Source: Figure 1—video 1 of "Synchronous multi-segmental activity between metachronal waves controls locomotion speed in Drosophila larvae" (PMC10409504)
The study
The authors ask how Drosophila larvae vary their crawling speed. They measure body and muscle movements in freely crawling animals, then study neurons of the ventral nerve cord that may control them.

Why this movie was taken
It is part of the basic description of muscle movement in unmanipulated larvae. A wandering third-instar larva crawls freely on 1.5% agarose darkened with black ink and is filmed from the side; the plate was moved by hand to keep the body wall in focus. GFP in the tendon cells (sr-Gal4), shown in grey, marks the ends of body wall muscles. Coloured dots are overlaid; they appear to be tracked points. The paper tracked the ends of LT2 (a transverse muscle, perpendicular to the body axis) and of DO1 and VL4 (longitudinal muscles) with DeepLabCut, but gives no colour key for the dots. Single panel. Recorded at 30 frames per second; playback speed is not stated, and no clock or scale bar is visible. The authors label this larva a fast crawler; a companion movie shows slow crawling.

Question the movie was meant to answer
How do the transverse and longitudinal muscles of different segments change length during crawling, and with what timing relative to each other?

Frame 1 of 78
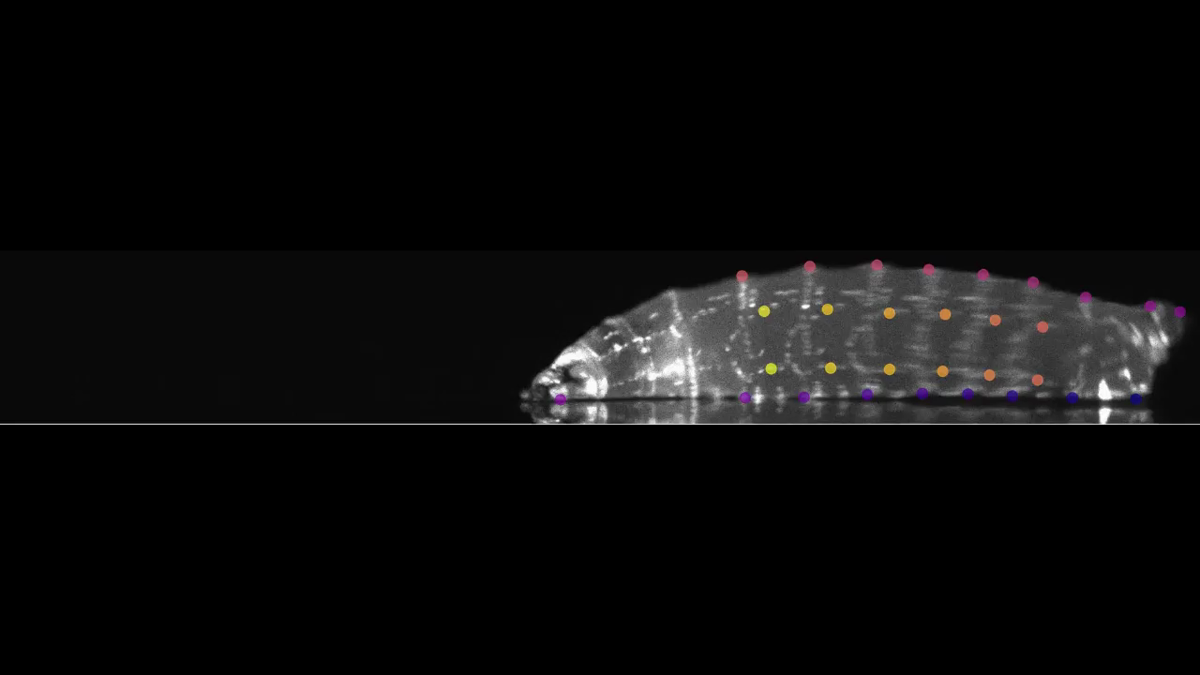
A crawling larva is a soft, fluid-filled tube driven by about 30 muscles in each abdominal half-segment, each pulling on the cuticle through epidermal tendon cells. Here the tendon cells carry the GFP, so the rows of bright cells mark where muscles end, and the muscles' lengths are read from the gaps between them. Longitudinal muscles such as DO1 and VL4 span a segment along the body axis and shorten it; transverse muscles such as LT2 run around the flank and draw it in dorsoventrally. From other work, forward crawling is a wave of contraction passing from tail to head, driven by motor neurons in the ventral nerve cord. The tracking asks when each muscle type shortens, segment by segment. The paired flank points probably mark the ends of LT2, and the dorsal and ventral rows the longitudinal attachments.

The larva holds its head down on the agarose and arches its mid-body. Mid-abdominal segments are shorter than those ahead and those nearer the tail, ventrally by about a quarter, so a wave may already be midway along the abdomen. Segments may also differ in resting length, so one frame cannot settle this. The paired flank points are about equally far apart in every segment, giving no clear sign of local LT2 shortening.

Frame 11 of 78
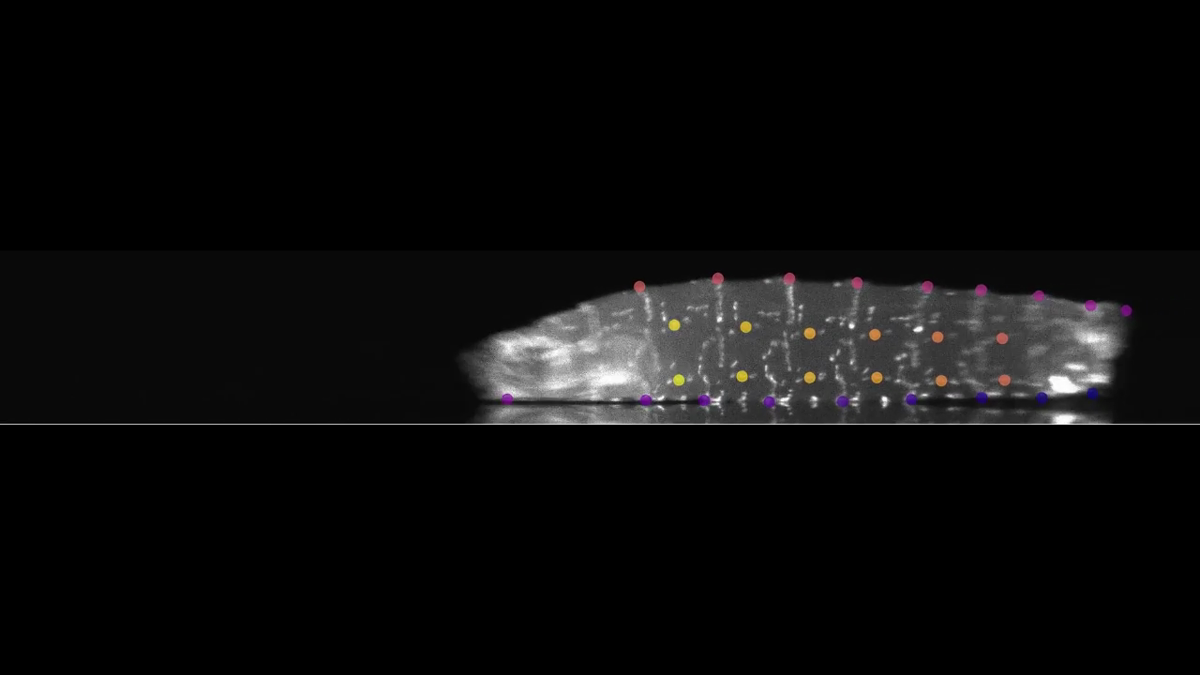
The larva finishes one forward wave and begins the next. The suspected wave is confirmed: longitudinal shortening moves headward as the rear segments lengthen behind it, until the front abdominal segments are briefly the shortest ventrally and then re-extend, packing the thorax into a blunt dome. The tail stays planted during this sweep. Near the end the tail starts forward, the rear segments shorten again, and the head and thorax shoot ahead, so the strokes overlap. The thrust is probably hydrostatic, with hemolymph pushed forward and the front longitudinal muscles relaxing.

The presumed LT2 points now draw together, reversing the first frame's lack of change. The rearmost pair leads by about a frame, and mid-abdominal and rear pairs all reach roughly three-quarters of their earlier spacing; the foremost pair changes least. The two rearmost pairs narrow when their segments have already re-extended, and more than half of the mid-abdominal narrowing also comes after re-extension. Local stretch therefore cannot explain most of it. LT2 probably contracts actively and broadly between longitudinal waves, after longitudinal contraction in these segments, the order known from other work (PMC6572865, PMC6994239).

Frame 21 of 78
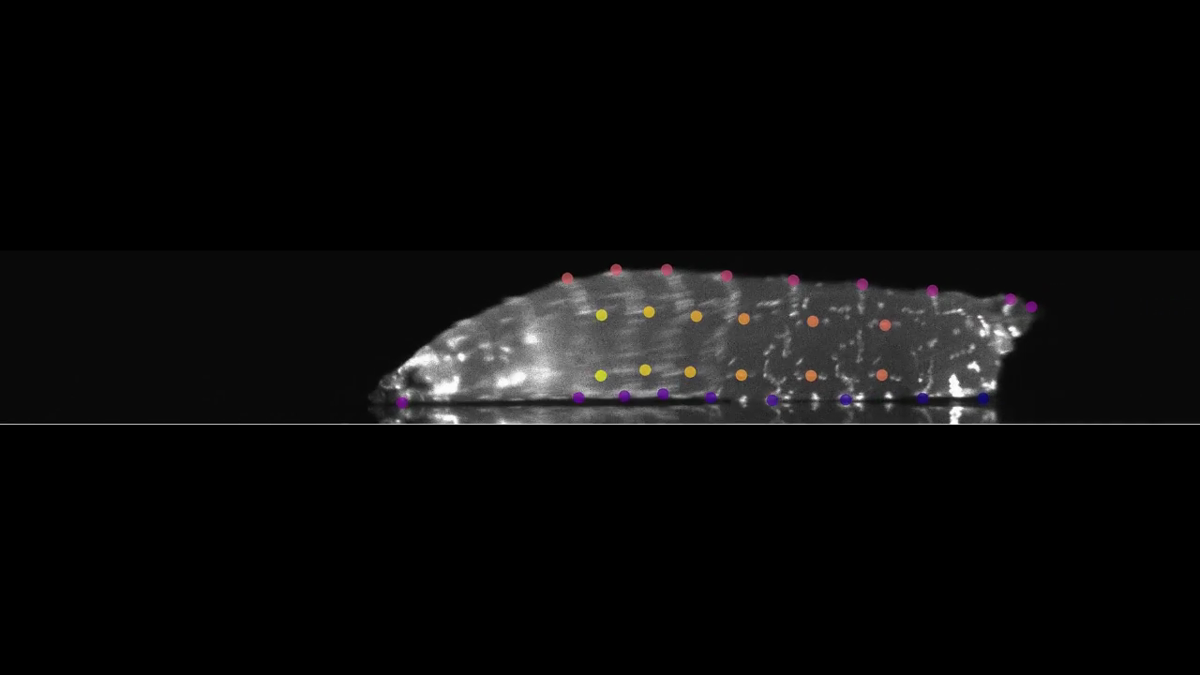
The larva drives the next longitudinal wave almost the length of the abdomen. At first the front abdominal segments hold their place while the tail, slightly raised, swings forward and the head finishes extending, so head and tail advance together. The tail then re-plants and the mouthparts stay put, probably hooked into the agarose. Between these anchors shortening travels headward, with three or four segments short at once, their ventral edge slightly lifted, while the rear segments re-extend. In most segments the dorsal attachments close one to three frames before the ventral ones, yet both re-open almost together. DO1 may be recruited before VL4, or agarose friction may hold the ventral cuticle.

The presumed LT2 points do the opposite. Mid and rear pairs spread by roughly a third as their segments shorten longitudinally, consistent with LT2 relaxing. Fluid displaced by longitudinal contraction could also stretch these muscles, since the body becomes taller there. By the end the rearmost pair begins to close again behind the wave, by about 7% while its segment holds its full length. That supports LT2 contraction following longitudinal contraction, and local stretch does not account for it.

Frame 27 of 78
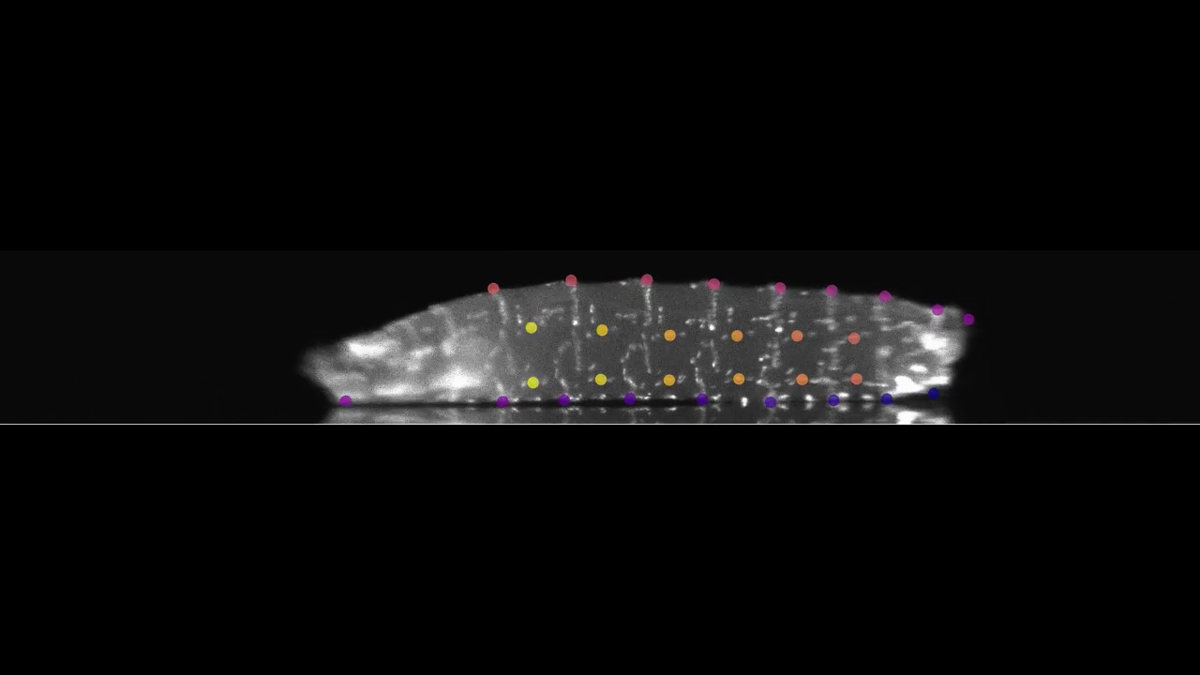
The larva finishes this forward wave and starts another. The longitudinal muscles of the front abdominal segments relax, first in the more rearward ones, while the mouthparts stay planted and the head is compressed into a blunt dome. The head then shoots forward as the tail slides ahead and the rear segments shorten. Forward thrust and the next wave thus overlap again. At the tail the dorsal edge swings forward before the ventral edge lets go, so the dorsal lead seen in the previous wave is present from wave onset. Dorsal muscles may lead there, or agarose friction may hold the ventral cuticle.

The presumed LT2 points close in many segments almost together, by about a fifth in the mid-abdomen and rear, less in the foremost pair, then hold. The rearmost pair narrows although its segment is not lengthening, and stays narrow as that segment shortens. Local stretch therefore cannot explain it, favouring active LT2 contraction, though fluid moving into the re-extending front could still help slim the body.

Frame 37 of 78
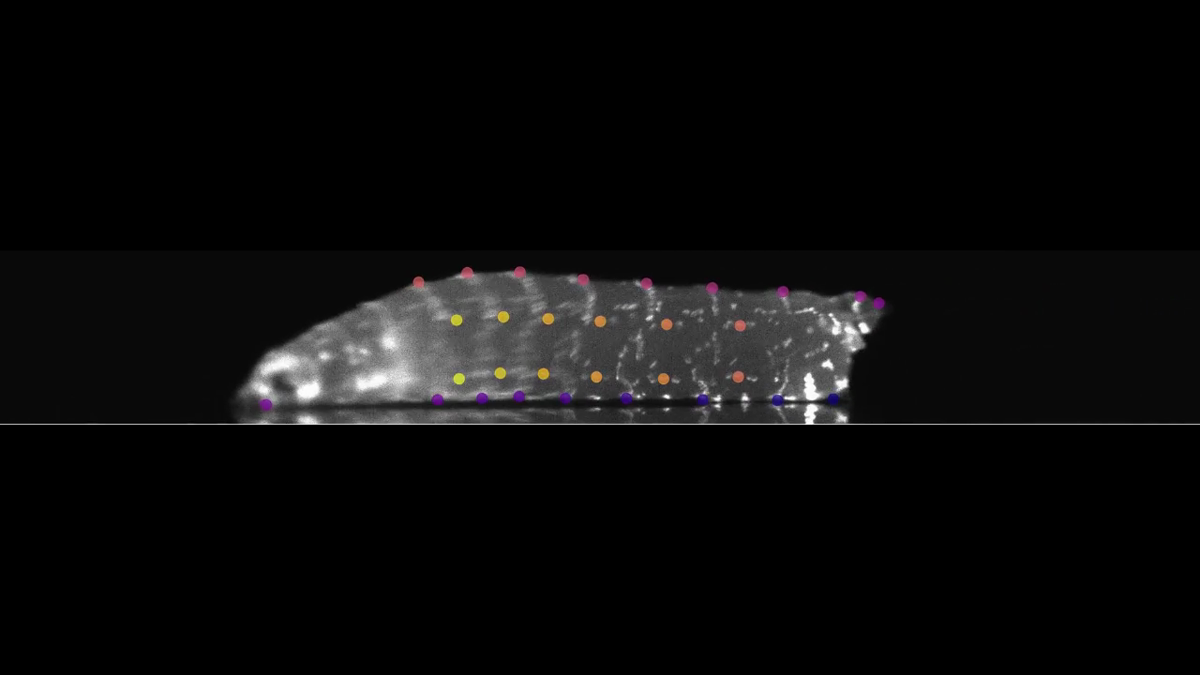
The larva finishes its forward thrust and drives the next longitudinal wave into the front abdomen. The lifted tail swings forward and re-plants by about mid-interval, just as the mouthparts stop advancing. Between these anchors shortening passes headward, with several segments short at once and their ventral edge raised. The rear segments then re-extend, carrying the front abdomen forward and compressing the thorax against the stationary mouthparts.

The presumed LT2 points stop holding and spread by about a third in the mid-abdomen and rear, much less in the foremost pair. They open almost together, whereas longitudinal shortening is sequential. The rearmost pair stays narrow after its segment has shortened ventrally, then keeps widening as the segment re-extends. This refines my earlier description of simple opposition within each segment: LT2 probably relaxes across many segments at once, perhaps helped by fluid pressure stretching the flank. Slight closing of the rear pairs at the end may mark renewed LT2 contraction.

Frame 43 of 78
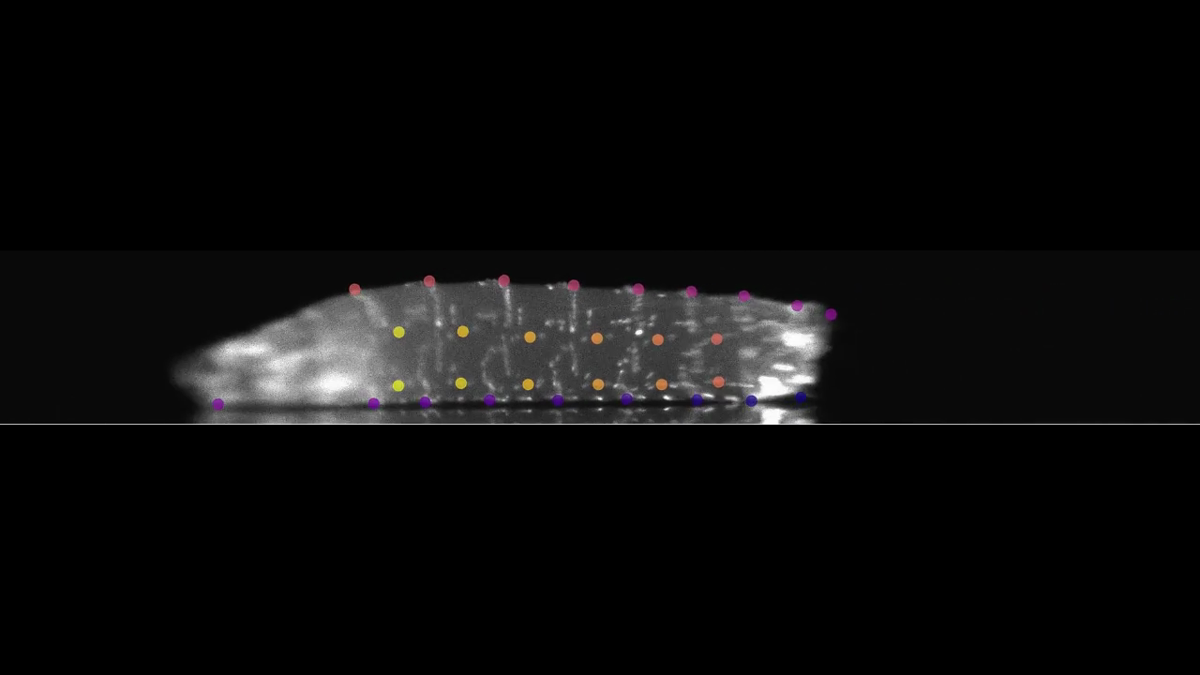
The larva ends one wave and starts the next at the tail before the head thrust begins. Longitudinal muscles of the front abdomen relax from rear to front, re-extending their segments and packing the thorax against stationary mouthparts. Meanwhile the dorsal tail slides forward and the dorsal rear segments begin shortening. The ventral tail follows, barely lifting at the end, and only then does the head shoot ahead. Tail contraction probably raises internal pressure, helping push the relaxed front forward once the mouthparts let go. The dorsal lead recurs, still explicable by ventral friction.

The slight closing of the rear LT2 pairs, tentative earlier, now becomes clear shortening: about 15% from mid-abdomen to tail, less in the foremost pairs. The rear pairs lead slightly, but all overlap. The rearmost pair narrows mostly while its segment is not lengthening, and a mid-abdominal pair keeps narrowing after its segment stops extending. Both favour active LT2 contraction over local stretch, near-synchronous across segments and bridging two longitudinal waves.

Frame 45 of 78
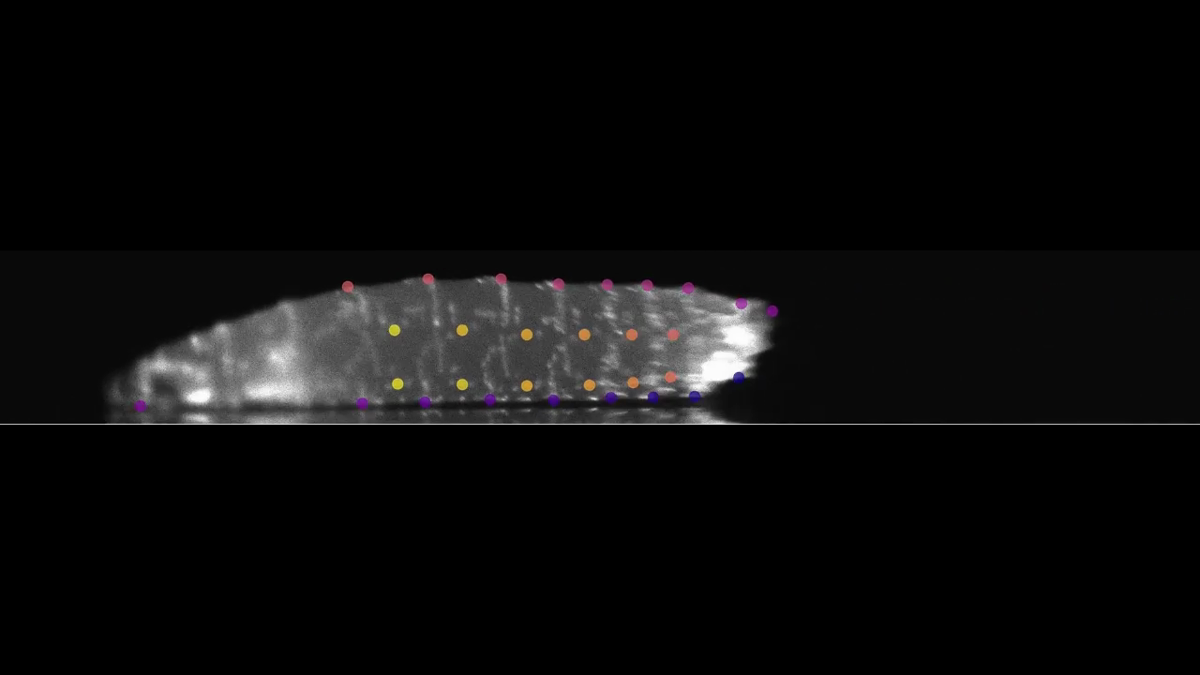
The larva is now in the fast phase of its stride, moving head and tail forward around a stationary front abdomen. The head and thorax together lengthen by about 40% while longitudinal shortening spreads from the rear segments into the mid-abdomen. Overall length grows by only about 3%, as expected if fluid and viscera displaced by rear contraction help extend the relaxed thorax. In other work head and tail are coupled in this way, as a piston phase (PMC9199175). The two ends do not keep the same speed, however: the head is already slowing while the tail speeds up, allowing for a missing moment just before the last frame. Coupling is thus probably loose, with the thorax stretching and the mouthparts gripping at their own times. The ventral tail peels off the agarose and now keeps pace with the dorsal tail; this release is consistent with friction contributing to its earlier lag.

The presumed LT2 points first hold short, then mid-abdominal pairs spread by nearly a tenth, perhaps because LT2 begins relaxing or pressure stretches the flank. The rearmost pair stays short although its segment shortens lengthwise by about a quarter. LT2 and longitudinal muscles can therefore be short together there, probably through overlapping contraction, rather than strictly alternating.

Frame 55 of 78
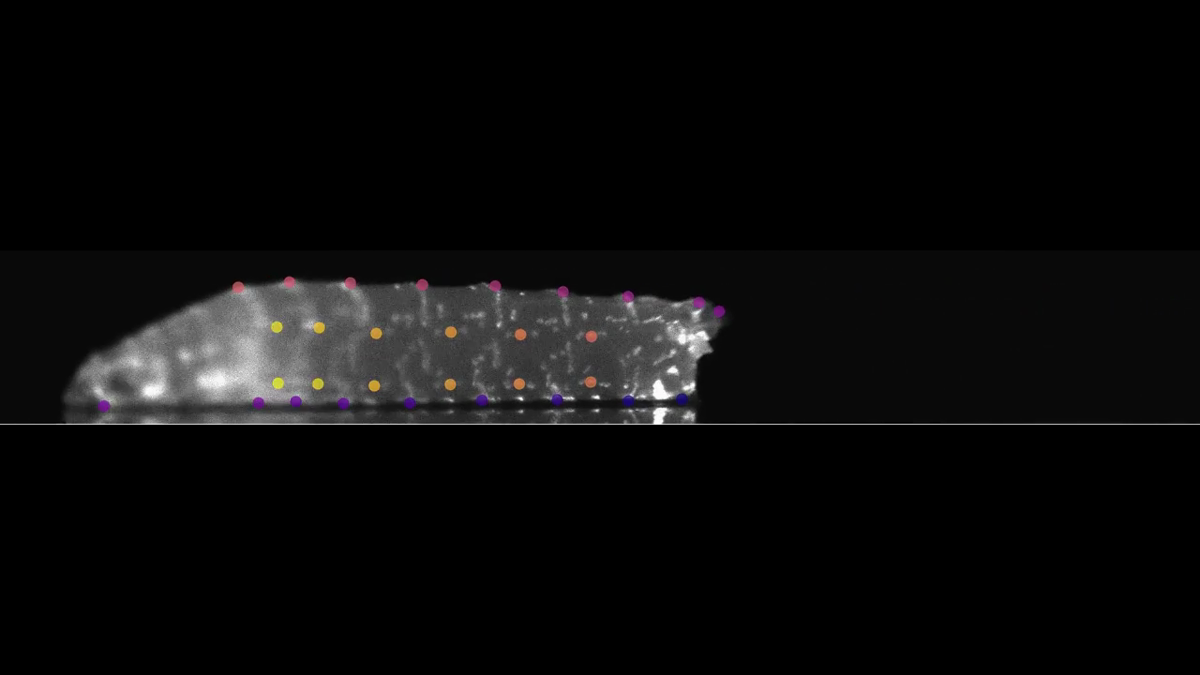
The larva brakes its forward thrust and carries the next longitudinal wave from the tail to the front abdomen. Mouthparts stop first; the ventral tail re-plants just after. Between these anchors the shortest ventral segment shifts headward while rear segments re-extend to more than twice their shortest length, pushing the front abdomen forward and packing the thorax into a blunt dome. At the end the dorsal tail starts sliding ahead of the nearly stationary ventral tail, probably beginning another wave.

The presumed LT2 points again open early and broadly, except that the rearmost pair opens two to three frames later, by about a quarter, as its segment passes its shortest and begins to re-extend. Local longitudinal bulging cannot explain that; delayed LT2 relaxation, or pressure from elsewhere, could. Finally all pairs narrow together, by about 5–15%, most at the rear. The rearmost segment's length is then steady and the foremost is still shortening, so stretch-induced narrowing is unlikely. This favours near-synchronous LT2 contraction, beginning before the longitudinal wave leaves the front.

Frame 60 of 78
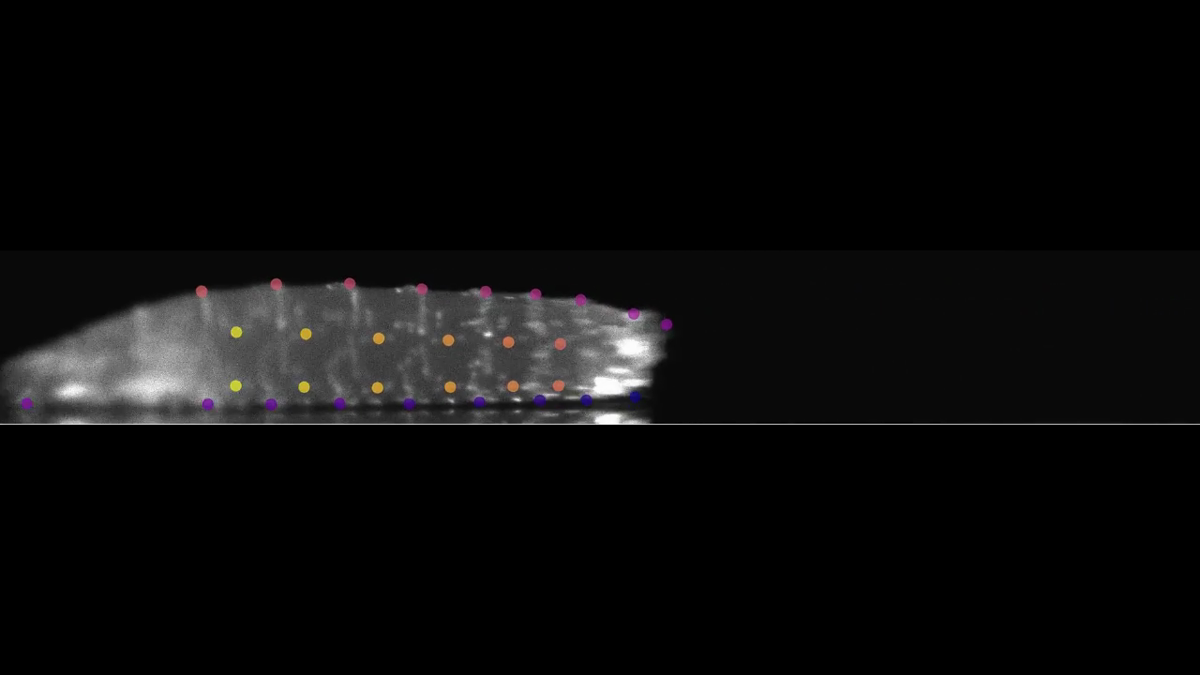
The larva passes from one wave into the next, confirming the wave suspected at the tail. Longitudinal muscles of the front abdomen relax from rear to front: their segments re-extend and pack the thorax against the planted mouthparts. Dorsal rear segments are already shortening; ventral ones lag, then catch up as the ventral tail accelerates to match the dorsal tail. Only then do the mouthparts let go. The head lifts slightly and shoots forward, and the thorax stretches by nearly a third, probably pushed by fluid from the contracting rear. The mid-abdomen barely moves, consistent with its serving as the anchor.

The presumed LT2 pairs continue narrowing, by about a tenth from mid-abdomen to tail and least in front. A mid-abdominal pair narrows at nearly constant segment length, and the two rearmost narrow while their segments shorten by a fifth to a third. Local stretch cannot explain this, so LT2 probably contracts actively and broadly, overlapping longitudinal contraction at the rear.

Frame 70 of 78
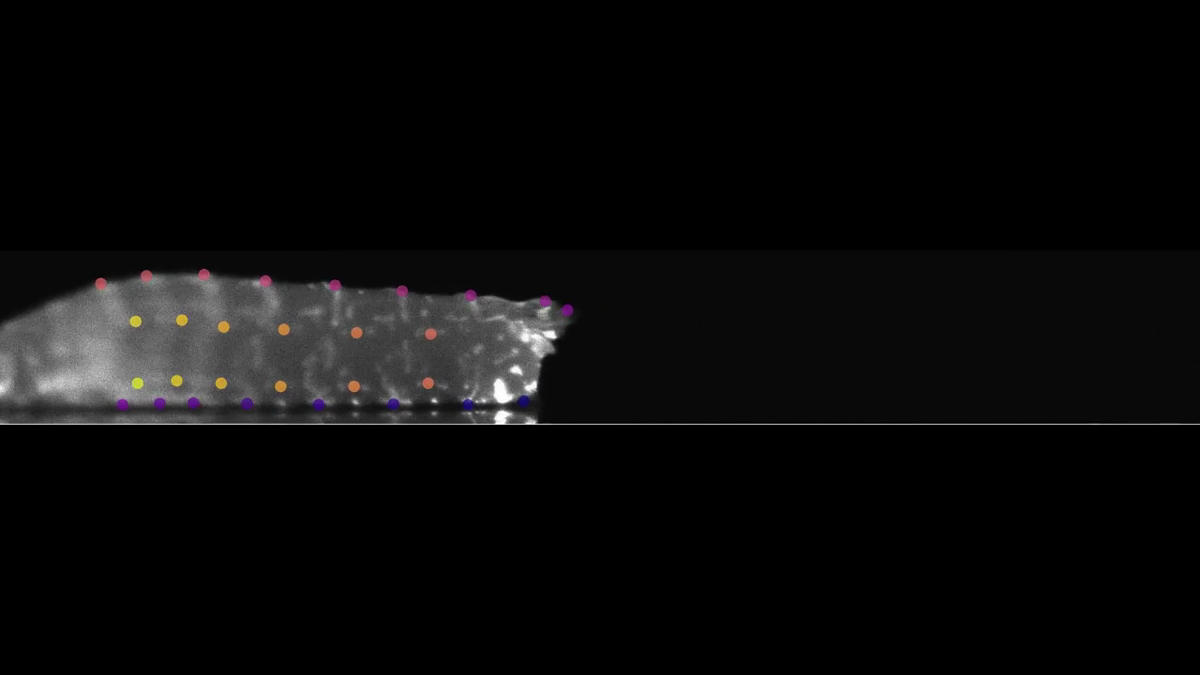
The larva carries one longitudinal wave from the tail to the front abdomen. The ventral tail lifts, swings forward and re-plants about mid-interval while the front abdomen holds nearly still. Shortening then travels headward from this anchor, with three or four segments short at once. Behind it, a rear segment re-extends to more than twice its shortest ventral length, probably helping push the front forward. The mouthparts have left the field, so the front anchor is inferred. At the end the dorsal tail creeps forward ahead of the ventral tail, probably starting another wave.

The presumed LT2 pairs open early and broadly, by roughly 20–40%. The foremost widens before its segment shortens much, and the rearmost opens late, as its segment re-extends. Local bulging explains neither, favouring broad LT2 relaxation or body-wide pressure. All pairs then narrow slightly, by about 3–9%, while rear segments hold their length and the foremost still shorten. This repeats the previous stride: LT2 probably begins contracting across segments before the longitudinal wave finishes.

